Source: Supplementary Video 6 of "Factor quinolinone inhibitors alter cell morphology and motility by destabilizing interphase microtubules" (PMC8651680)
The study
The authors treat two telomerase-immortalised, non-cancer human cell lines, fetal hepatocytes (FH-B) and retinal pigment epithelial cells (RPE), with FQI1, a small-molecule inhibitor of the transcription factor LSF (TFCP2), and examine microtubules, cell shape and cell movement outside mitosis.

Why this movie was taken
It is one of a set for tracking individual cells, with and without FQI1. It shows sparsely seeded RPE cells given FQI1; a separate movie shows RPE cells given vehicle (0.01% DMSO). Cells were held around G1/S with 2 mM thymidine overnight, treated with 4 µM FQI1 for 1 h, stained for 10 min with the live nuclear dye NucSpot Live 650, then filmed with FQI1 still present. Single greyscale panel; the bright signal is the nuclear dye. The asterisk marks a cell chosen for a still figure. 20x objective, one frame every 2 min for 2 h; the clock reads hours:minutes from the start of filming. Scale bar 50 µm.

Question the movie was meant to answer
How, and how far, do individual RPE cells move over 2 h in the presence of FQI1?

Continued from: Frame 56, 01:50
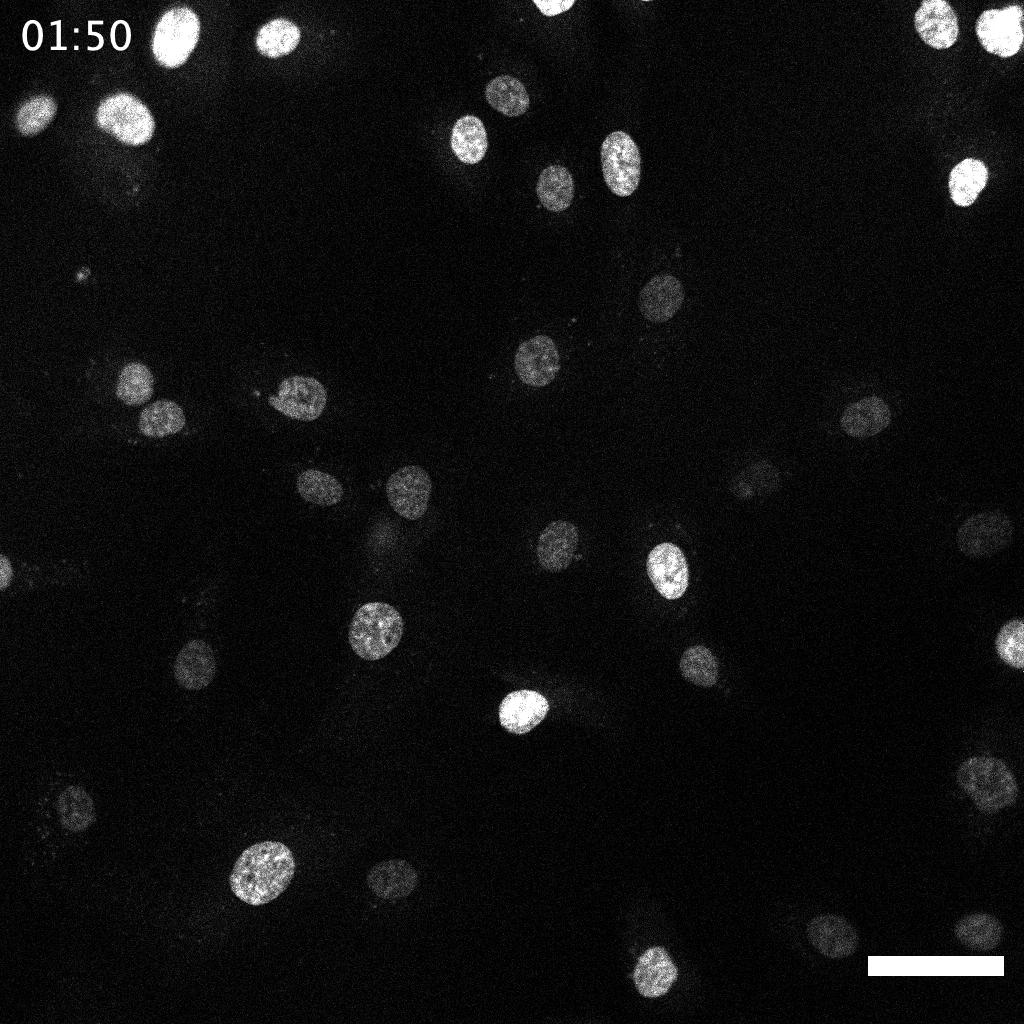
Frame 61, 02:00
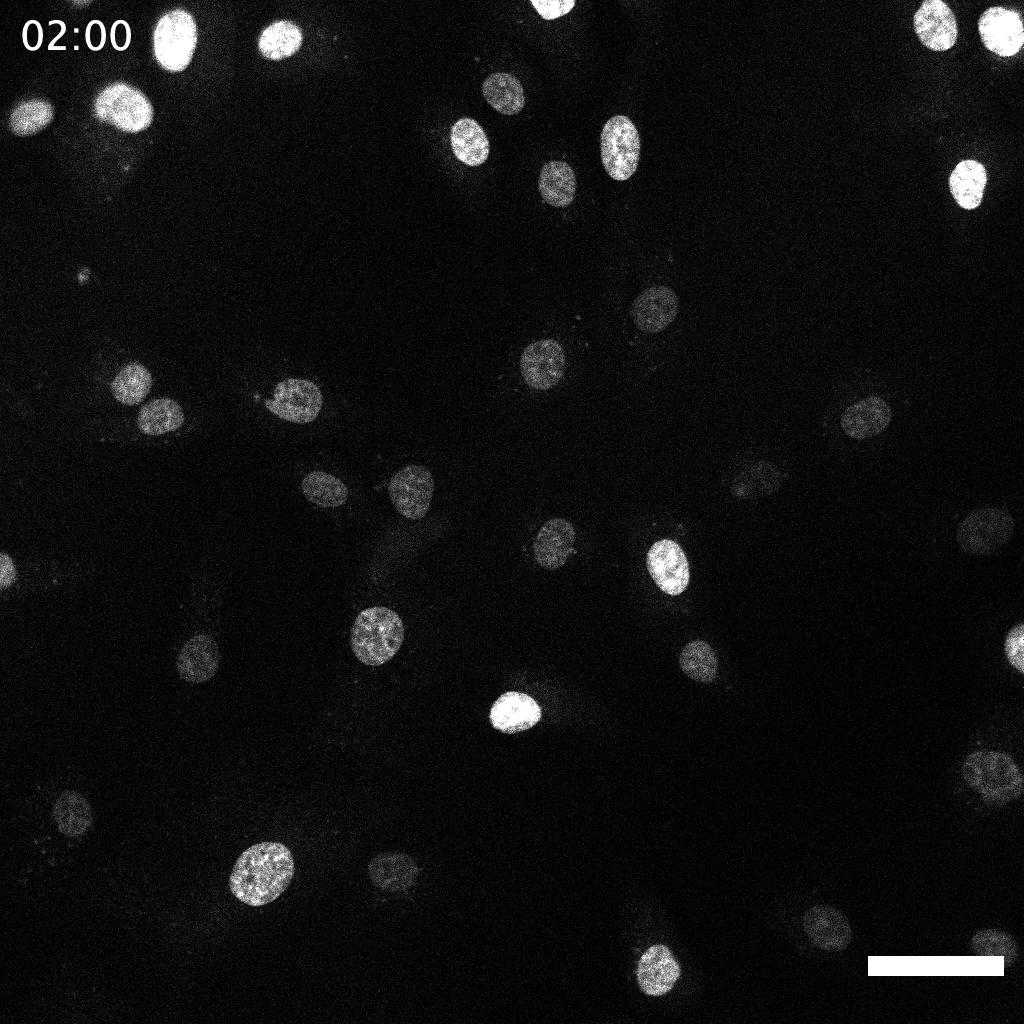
Migration continues to the end of filming, so FQI1 has not halted RPE cells within three hours of exposure. One elongated nucleus in the upper centre advances about 6 µm along its long axis, and one at the lower right covers about 7 µm on a different heading, while several large nuclei shift about 2 µm or less. Shared drift cannot explain this spread.

The lower-centre nucleus continues its return by only about 3 µm, turning nearly sideways, with most of the visible haze still on the side it left. That fits a nucleus repositioned within its cell, or a cell slowly repolarising, better than forward migration. In the upper-left cell, the tail speck again moves about 8 µm toward the nucleus, which itself advances about 4 µm, so the rear is probably still retracting.

The hazy body fades and spreads into an elongated smear after 01:54, which fits an unattached object changing tilt or focus. The pointed nucleus keeps its tip and notch while creeping about 2 µm tipward, so a lasting shape and a weak pull could coexist. No mitosis has appeared. The thymidine hold alone does not account for that, since two nuclei divide in the vehicle movie after the same hold; with thirty-odd nuclei, chance could.

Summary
RPE cells crawl by extending an actin-driven front, gripping the substrate and retracting the rear, with microtubules helping to sustain polarity. Here the nuclei, and faint cytoplasmic haze in a few cells, report that cycle while FQI1 is present. The cells move independently throughout. After allowing for 3–5 µm of shared drift, mostly in the first half hour, the right-edge nucleus runs about 35 µm by 01:04, losing its short tail as it makes a sudden step, then slows sharply. The upper-left nucleus travels about 49 µm along a nearly straight path. Its tail stretches until about 01:04, then draws in, so the whole cell is probably migrating. Others barely travel, turn in place or double back. The lower-centre nucleus advances about 20 µm by 01:28, then returns about 13 µm by 02:00 while its haze largely stays put, so nuclear repositioning within the cell, or reversal, fits. No mitosis appears; two nuclei divide in the vehicle movie after the same thymidine hold, but these numbers are too small to blame FQI1.

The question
In FQI1, RPE cells move individually, on different headings and often intermittently. Of 27 nuclei followed throughout, net displacement over 2 h ranges from about 1 to 49 µm, with a median near 13 µm; eight exceed 20 µm. The marked cell's nucleus ends about 10 µm from its start. The fastest cell averages about 0.4 µm/min, and brief bursts reach about 1 µm/min. Comparing 00:00 with 02:00 shows net travel; 00:32, 01:04, 01:28 and 01:50 show pauses and reversals. In the vehicle movie, 44 nuclei measured the same way have a median near 24 µm, and 26 exceed 20 µm. From 00:32 onward the medians are about 12 µm with FQI1 and 19 µm with vehicle. The treated cells therefore travel less far, as the authors conclude, while their paths are about equally straight. FQI1 disturbs interphase microtubules in other work by this group [PMC9200292], a plausible cause not seen here. This is one field per condition, the vehicle field is more crowded, and its drift is larger and less certain. Whole-cell edges are mostly unseen.

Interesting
1. Some nuclei reverse. The lower-centre one does so, and the left member of the upper trio travels about 10 µm, then returns most of the way. Poor microtubule support of the front could cause this, but two of 44 vehicle nuclei also lose more than 5 µm of outward travel, one of them in a dividing cell, so FQI1 need not be responsible. The reversals are clear; the cause is a guess. Label membrane and microtubules, and score many fields.

2. Two left-side nuclei close from about 27 to 17 µm apart by 01:36, then both shift leftward. The cells may adhere or follow each other rather than repel. Confidence is low: one pair, unseen edges. Image membranes and cadherin, and score many collisions.

3. The pointed nucleus keeps its tip and notch for 2 h, yet creeps about 5–6 µm tipward after 01:04. A lasting deformation could coexist with pulling. The shape is clear, the mechanism uncertain. Label lamin and actin, then disrupt LINC complexes.

